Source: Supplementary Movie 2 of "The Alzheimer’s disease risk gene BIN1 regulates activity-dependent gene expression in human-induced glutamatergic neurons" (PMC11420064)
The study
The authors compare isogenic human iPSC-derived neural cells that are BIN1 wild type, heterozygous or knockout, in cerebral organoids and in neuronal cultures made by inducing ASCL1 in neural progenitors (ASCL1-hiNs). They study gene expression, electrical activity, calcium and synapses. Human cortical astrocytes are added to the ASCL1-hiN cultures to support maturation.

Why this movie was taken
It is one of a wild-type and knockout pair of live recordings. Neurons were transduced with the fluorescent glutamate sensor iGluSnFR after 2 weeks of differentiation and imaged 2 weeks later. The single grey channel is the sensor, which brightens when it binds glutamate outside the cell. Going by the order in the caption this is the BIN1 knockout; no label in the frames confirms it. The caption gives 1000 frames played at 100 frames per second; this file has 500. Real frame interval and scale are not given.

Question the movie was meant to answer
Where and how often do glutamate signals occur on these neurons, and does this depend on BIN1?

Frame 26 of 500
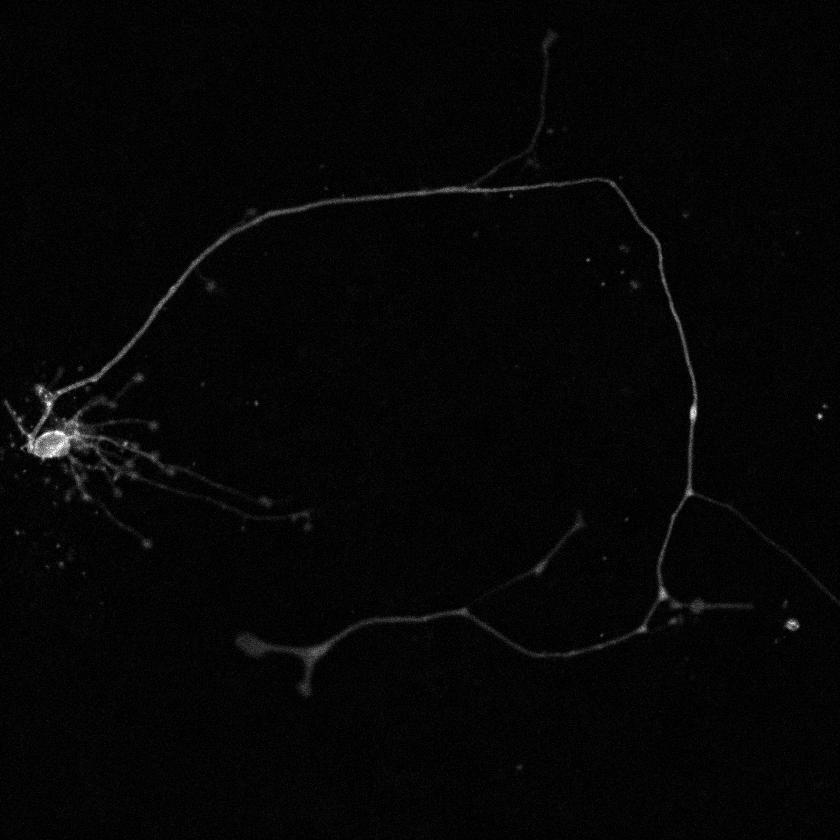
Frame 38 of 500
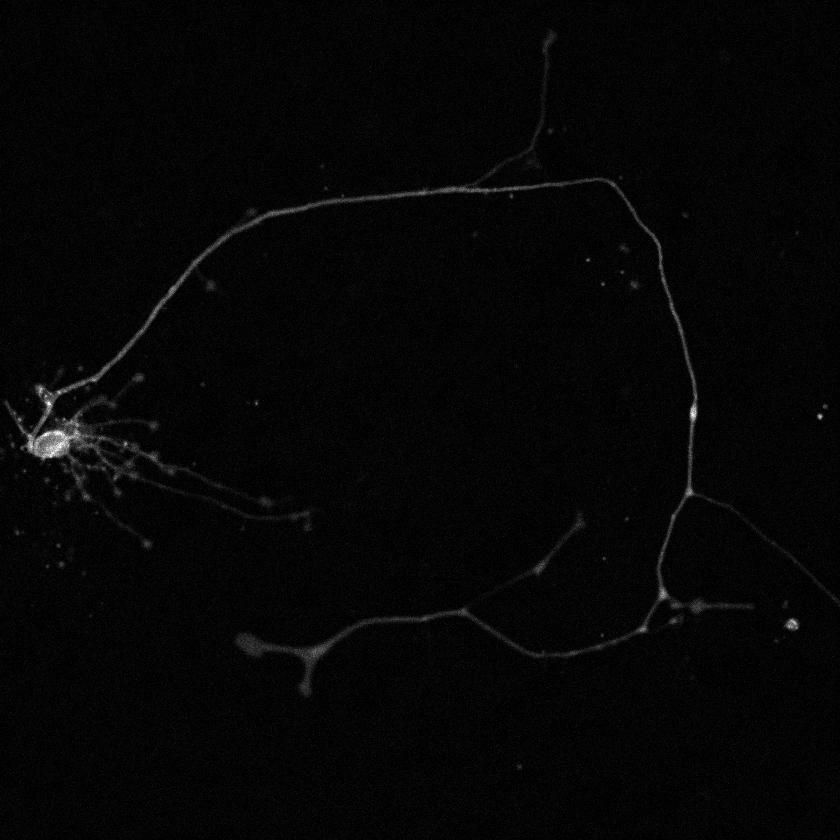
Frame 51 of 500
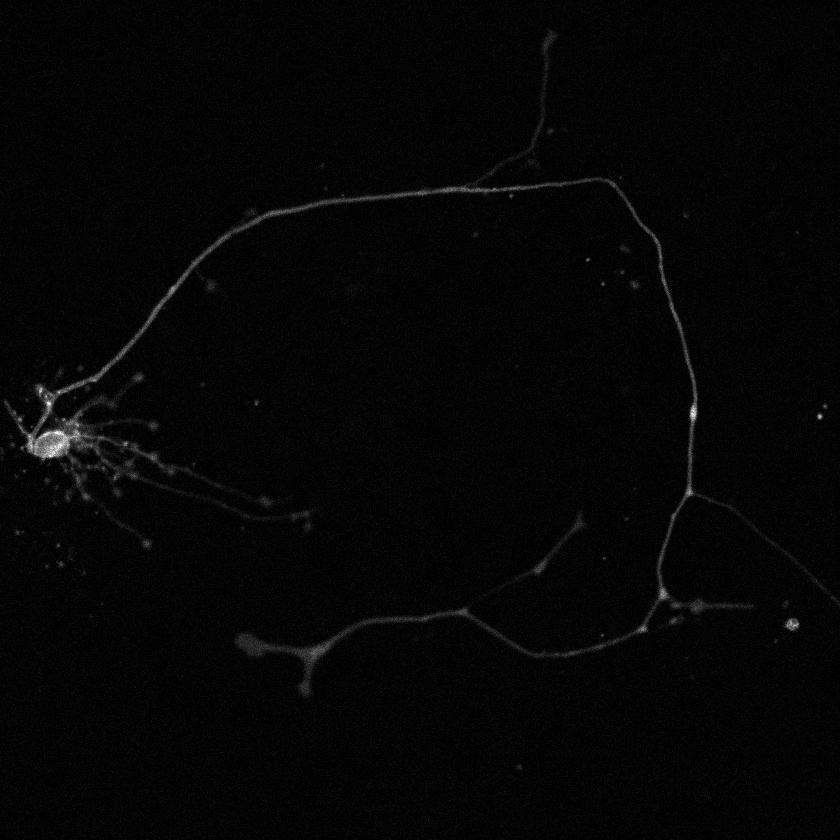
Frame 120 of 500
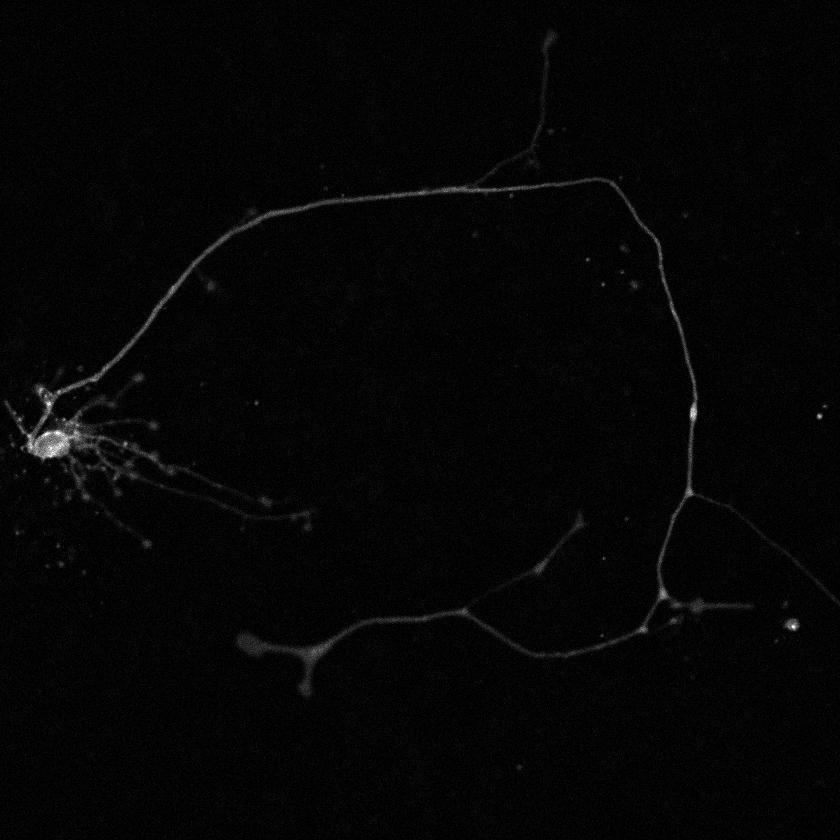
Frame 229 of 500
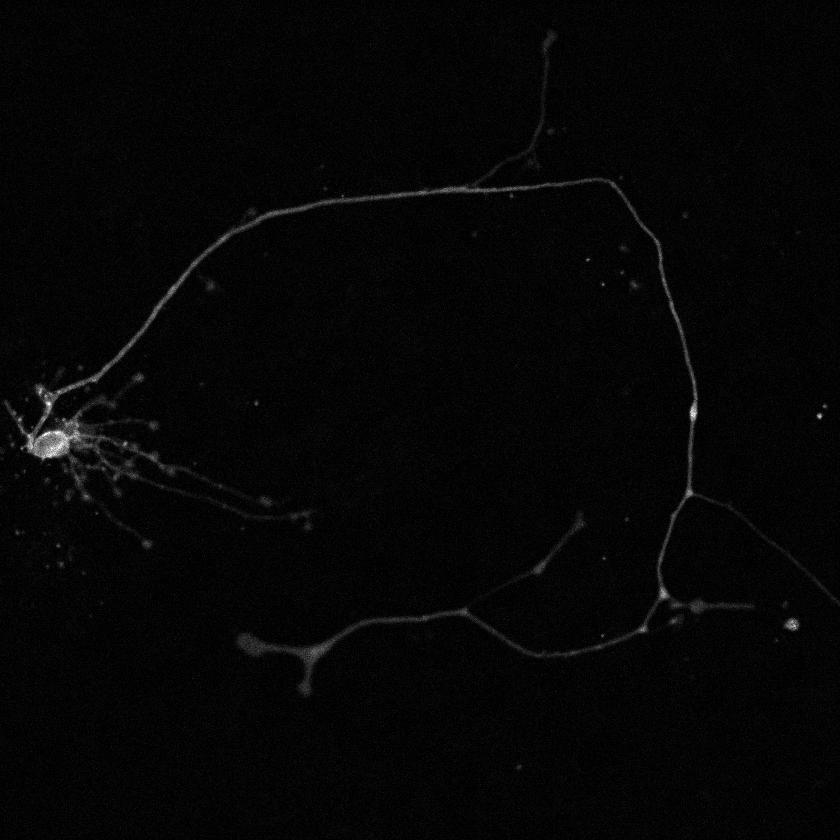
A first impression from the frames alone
Two distant hot zones take the largest share of every wave. In all ten waves the same two regions gain most (about 12% at the soma, about 15% at the axon base and distal stretch). The intervening axon and the dendrites gain 5-8%, and the growth-cone-like endings about 4%. If glutamate spread evenly through the medium, sensor of equal access would respond equally, so a fixed map suggests fixed places of crowded input or of the cell's own release. A strong response on a distal axon is the less expected part. It could mark axo-axonic contact, release from this axon, or a neighbour's terminals passing by. Different fractions of surface sensor or background light could also make such a map.

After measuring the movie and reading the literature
Glutamate bursts favour the same cell regions
In one human neuron, each of ten culture-wide glutamate bursts brightened the same regions most (the cell body and one far stretch of its long process), and the far stretch also dimmed soonest, which suggests, without proving, that glutamate arrives at fixed places.

The test that would settle the cause, saturating glutamate on the same cell, cannot be run on this file, and no marker shows neighbours or synapses. What follows separates what is seen from what is inferred.

Seen. The neuron brightens in ten waves about ten seconds apart. The distal stretch before the bright swelling gains 16%, the soma 13%, the axon base 10%, the mid axon 6%, and everything past the swelling under 5%. The distal stretch leads every other region in nine of nine waves, and the map repeats in all ten (each versus the rest r=0.77-0.89). The first reader's observation stands, except that the base is 10-12% rather than 15%. The cell does not move, the process does not change width, and stretches of nearly equal brightness differ threefold in gain.

The important rival is that all parts meet the same glutamate but carry different fractions of surface sensor. The evidence is mixed. In its favour, a single scaled waveform predicts 91-93% of held-out signal and a second component adds about 2%. Against it as sole cause, the distal stretch decays sooner than the axon beyond the swelling in nine of nine waves, and the curves cross: three to five seconds after onset the hot stretch is back at baseline and the cold axon is still raised by 1.3%. Scaling cannot do that; a second, slow signal from another sensor pool could. Puncta near the hot stretch gain only 4-7%, which also counts against a broad local cloud of glutamate. I put local differences in glutamate at about 60% and sensor access at about 25%.

The partner movie, wild type by caption order, has waves every 42 frames. One process there gains more than five other process regions in ten of ten waves and decays faster in eight to ten of ten. Uneven, fixed gain is thus seen in two of two cells, the distal hot stretch in one. Nothing follows about BIN1.

The source paper reports only counts of active spots and events for this experiment (Supplementary Fig 8; text). Burst-locked glutamate in culture is known (PMC8153059, opened). What a limited search did not find is a map along one neuron that is fixed from burst to burst. I class this as a new case of a known kind, of modest interest. Whether spot counts in such cultures partly count network bursts is worth asking, but was not tested here.

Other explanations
Likelihoods are for the main cause of the map; the remaining 5% is for causes not thought of.

1. SENSOR ACCESS (fraction of sensor at the surface), about 25%. For: one scaled waveform gives 91-93% of held-out signal; the bright swelling gains little between two axon stretches, as internal sensor would; no calibration exists. Against, as sole cause: waveforms differ and cross in 9 of 9 waves. A mixed form survives: fast glutamate scaled by surface sensor plus a slow signal, such as pH, from another pool.
2. RELEASE FROM THIS PROCESS ITSELF. Part of the 60% local-glutamate reading and not separable from neighbours' release; about 15 of those 60 points. For: sharp edge at the swelling. Against: smooth gradient without clear bouton-like peaks; the soma is nearly as hot and needs another source.
3. LOCAL DIFFERENCES IN ASTROCYTE UPTAKE alone, about 8%. For: fast decay in the hot stretch, slow decay in cold parts. Against: strong uptake should lower the hot peak, not raise it.
4. FOCUS, MOTION, FLICKER, BLEACHING, DISPLAY, about 2%. Against: checks. A slow baseline rise of 4-8% over the first 60 frames is present in all regions.

Not a rival for the map: spread from hot to cold zones. The mid axon does not lag the soma (0.06 versus 0.12 frame), so no front is seen at 200 ms. The bend does lead the soma by 0.75 frame; its cause is unknown.

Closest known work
Nearest: PMC8153059 (opened, passages). Cortical cultures with astrocyte iGluSnFR and MEA: glutamate rises and falls with every synchronous burst, decay about 0.26 s. Same: burst-locked glutamate waves. Differs: whole-field signal on mouse astrocytes. Left as new: the uneven map along one human neuron, fixed from burst to burst, with faster decay in its hot parts.
PMC9917459 (opened, passages): untargeted iGluSnFR on hippocampal neurons responds alike in adjacent small regions and probably includes spillover. Differs: micrometre scale, no long hot stretch.
PMC7255799 (opened, passages): modelling; time course depends on diffusion, uptake and sensor level, so decay differences need not mean different glutamate.
PMC9926626 (opened, passages): clearance sensed differently at pre- and postsynaptic membranes in slices; evoked, separate cells.
PMC9129874, PMC6199391 (not opened; openings of abstracts only): sensor photobleaching; repetitive glutamate transients paralleling CA1 bursts.

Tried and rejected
My earlier reading that hot and cold axon converge to one shared late level is withdrawn: they cross. My earlier claim that sensor access is nearly excluded is narrowed by the held-out test. Focus, motion and display rejected. Spread of a front from hot to cold not seen. Single-site events between waves: 4 positive and 1 negative excursions beyond 4.5 robust SD in 144 quiet frames by 137 bins, but only events above about 18% per bin could be detected, so this says little; the earlier filter is not used. Wild-type soma gain of 28% discarded because the background box lay on the cell; with a fixed background, soma and surrounds gain 9.8%. A focus test on the wild-type hot process missed it, so focus is untested for that process; the cold downward process passed (sigma 1.726 to 1.726) and whole-frame shifts were at most 0.02 px.

